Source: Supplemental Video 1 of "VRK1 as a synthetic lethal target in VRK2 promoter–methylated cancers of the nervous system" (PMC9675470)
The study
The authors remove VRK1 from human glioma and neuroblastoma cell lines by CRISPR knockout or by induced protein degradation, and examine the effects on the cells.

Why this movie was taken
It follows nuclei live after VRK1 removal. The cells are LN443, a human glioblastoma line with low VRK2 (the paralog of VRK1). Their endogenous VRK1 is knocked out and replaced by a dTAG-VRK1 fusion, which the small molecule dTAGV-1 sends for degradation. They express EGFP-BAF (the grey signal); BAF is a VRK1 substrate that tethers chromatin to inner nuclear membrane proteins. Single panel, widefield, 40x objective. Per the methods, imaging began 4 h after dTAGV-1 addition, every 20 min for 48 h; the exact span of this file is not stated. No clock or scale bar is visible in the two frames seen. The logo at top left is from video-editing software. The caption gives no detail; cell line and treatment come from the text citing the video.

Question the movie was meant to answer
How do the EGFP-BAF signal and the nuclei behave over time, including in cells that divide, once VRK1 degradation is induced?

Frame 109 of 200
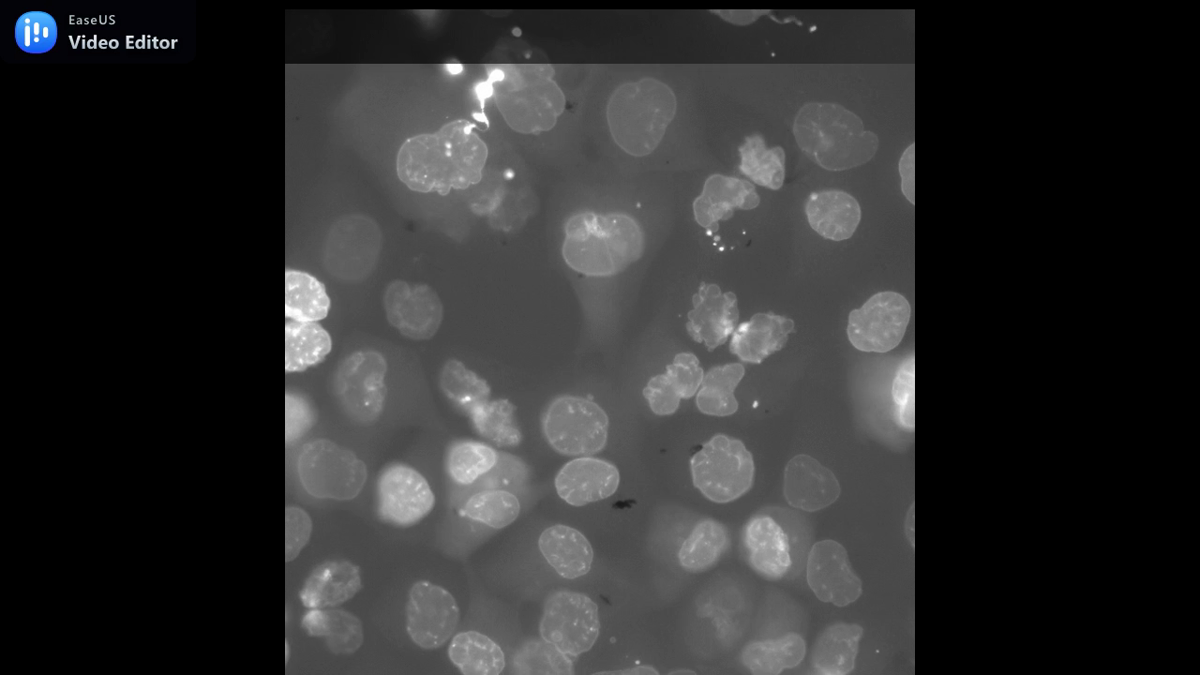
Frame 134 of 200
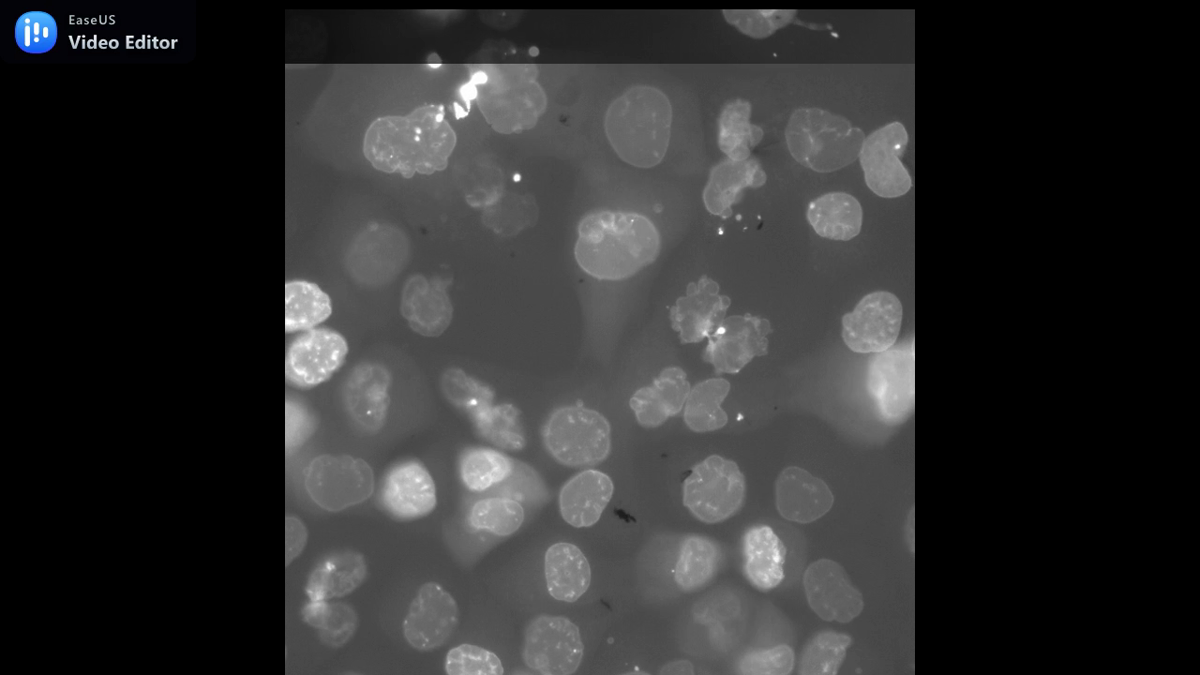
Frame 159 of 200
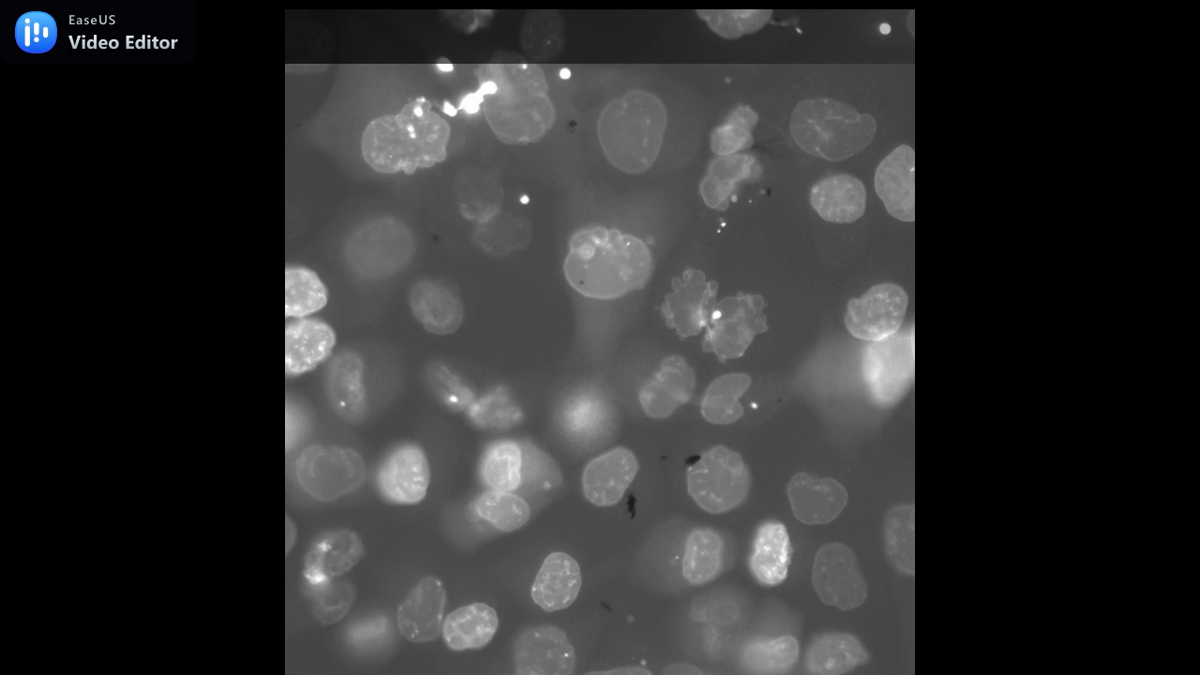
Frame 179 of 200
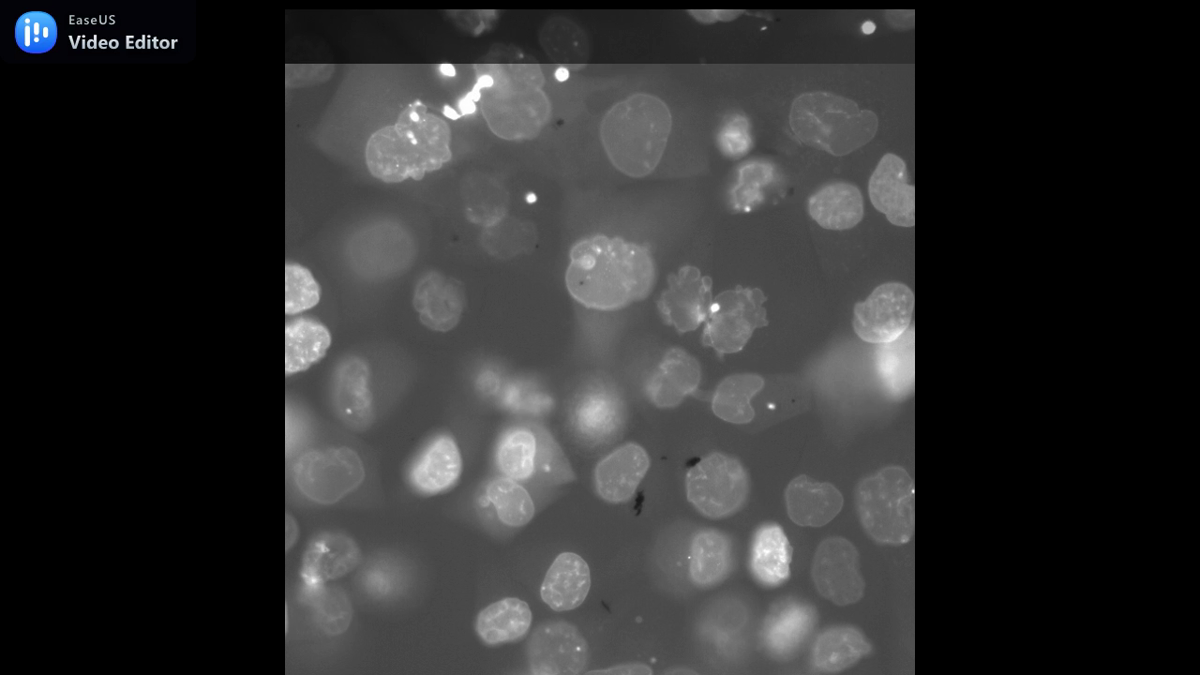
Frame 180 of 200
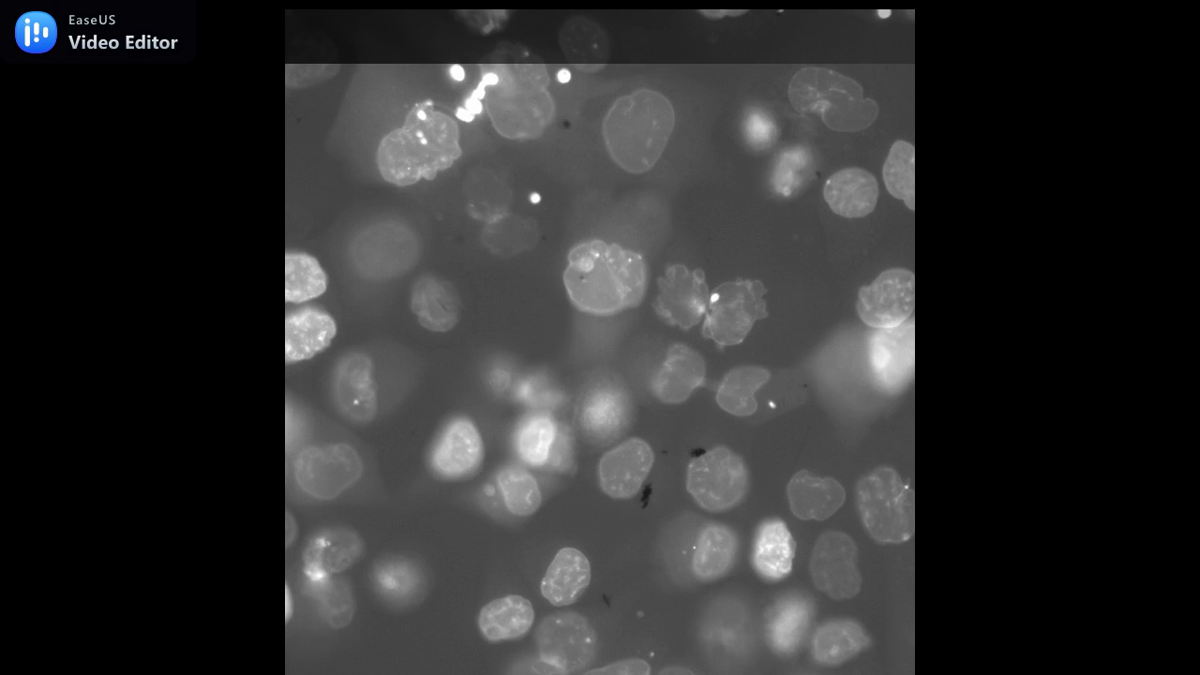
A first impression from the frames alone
Two sister pairs take opposite shape paths: the tethered pair gets more lobed, the pair that draws apart gets smoother. Seen: the petal-like pair keeps its bright BAF junction and its lobes sharpen from about frame 114. The left lumpy daughter, strongly lobulated in frames 34-109, loses most of its scallops after the pair draws apart (about 137-160). By 171-200 it is a rounder nucleus with only internal creases. Earlier notes treat deformity as persistent, so partial recovery is new. Inference: post-mitotic lobulation may be maintained by a tether to the sister and relax when the tether slackens, instead of being fixed at envelope reassembly. Limits: two pairs only, the smoothing nucleus is slightly out of focus late on, and a faint process remains between it and its sister.

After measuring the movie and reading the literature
One misshapen daughter nucleus looks rounder, still linked
After VRK1 is removed, one misshapen daughter nucleus takes on a rounder outline hours after division, but it drifts out of focus at the same time, is still joined to its sister by a strand, and so does not show that losing the link lets a nucleus recover its shape.

The tests that would decide the claim cannot be run here: there is no depth information, no DNA or lamin label, no control movie of these cells and no cutting of bridges. What follows concerns outlines in one movie.

When VRK1 is removed, daughter nuclei of these glioblastoma cells often emerge from mitosis lobed and joined by BAF-positive strands. The first reader contrasted two sister pairs: a petal-like pair with a bright junction that grows more lobed, and a pair that becomes smoother as it draws apart, and suggested that the link maintains the lobes.

Part of this is seen. In 1 of 2 daughters of the smoothing pair, the left one, axis ratio rises from a mean of 0.63 (frames 97-154) to 0.78 (161-197, one badly outlined image dropped), more than blurring earlier images produces. Its sister keeps a deep notch throughout. In 1 of 2 petals lobing clearly increases; the other scarcely changes.

Other measurements count against recovery of shape. The left daughter's solidity hardly moves until the last image measured. Its edges lose sharpness in the same images, and blurring earlier images to match accounts for most of the fine smoothing. Axis ratio also rises in the upper-right pair's left nucleus, which stays lobed, and in the notched sister. A rounder projection is therefore not proof of a relaxed envelope.

The tether idea is not supported, chiefly because the tether is not lost. The strand seen at frames 58-65 is visible again at 161-190, when the nucleus looks roundest and the sisters are farther apart. The right daughter shed its fine scallops earlier, with the strand in place. Two other pairs look by eye as if they break the rule, one smoothing with a bright junction and one staying lobed after its thread leaves view. They are weak evidence: the first pair's outlines are cut by the crop, and contact may hide the second pair's thread.

A change in height, tilt and focus is the likeliest reading, but it is inferred. Contact with the sister may deepen the waist: the cleft opens at frame 140 as the waist shallows. Yet waist depth overlaps between touching and separated images, and its correlation with gap is not significant. Haze suggesting cell rounding rises only slightly.

The paper reports ruffling and bridging; Figure 4F follows this pair but ends at 13 h, before the change. In normal-VRK1 cells, intact bridges deform nuclei and broken ones do so less. What remains is one nucleus, still linked, that looks rounder in projection.

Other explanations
1. Tether maintains lobes; slackening relaxes them (first reader). About 8%. FOR: petals keep a bright junction and lobes; L rounds as the sisters part; normal cells with broken bridges have less deformed nuclei. AGAINST, seen: L's strand is visible while it looks rounder, with centroid distance up from 45-51 to 58-70 px, so neither loss nor slackening is shown; R shed scallops with the strand present. Other pairs give only weak counterexamples: the bottom-left pair keeps its bright junction and looks smoother by eye, but its outlines are cut by the crop over 20-40% of their length, so its solidity values are not counted; the upper-right thread leaves view after f90 and its left nucleus looks lobed to f175, but contact may hide the thread, and its solidity also rises (0.75-0.78 at f118 to 0.86 at f175) as it defocuses.
2. Pure focus artefact. About 20%. Fine smoothing is mostly explained; axis ratio is not by Gaussian blur, which is an imperfect model of widefield defocus.
3. True relaxation of the envelope with time, independent of the tether. About 12%. R's early scallop loss fits; petals and upper-right nucleus do not.
4. Petal lobes sharpened by focus and spreading: likely before f111; B's later change occurs at steady sharpness and may be real.

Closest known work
PMC12528419 (passages opened; nearest for the idea): nuclei joined by intact chromatin bridges are under tension and elongated along the bridge, and are less deformed when bridges break. Differs: normal VRK1, elongation rather than lobing, real breakage; here no breakage is seen. 
PMC9675470 (source, opened): same cells, lobing and bridges, no recovery.
PMC10308086 (passages opened): lamina folds depend on cell height and spreading; removing cytoskeletal force does not round nuclei. No bridges or VRK1.
PMC13258145 (passages opened): BAF depletion, lobulation by solidity, bridges filmed 12 h; no shape recovery after breakage in passages read.
PMC11379398 (passages opened): Drosophila reassembly defects; no recovery found in passages read.
PMC6548778 (abstract only): disturbed envelope reassembly alters nuclear shape.
Left as new: only that 1 VRK1-depleted daughter looks rounder in projection hours after mitosis while still linked.

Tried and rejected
My first draft said the bottom-left daughters measurably smooth; a check showed those outlines cut by the crop (20-40%), so the numbers are withdrawn. It also treated contact as a clear cause of the waist and axis ratio as sound evidence of rounding; a check weakened both. Single-threshold outlines merged R with a neighbour at f47-54 and split A at f154. Multi-threshold defect depths leak for the petals and were not used. First strand measure hit nuclear edges, replaced in a check. Checks showed the wrong cells.

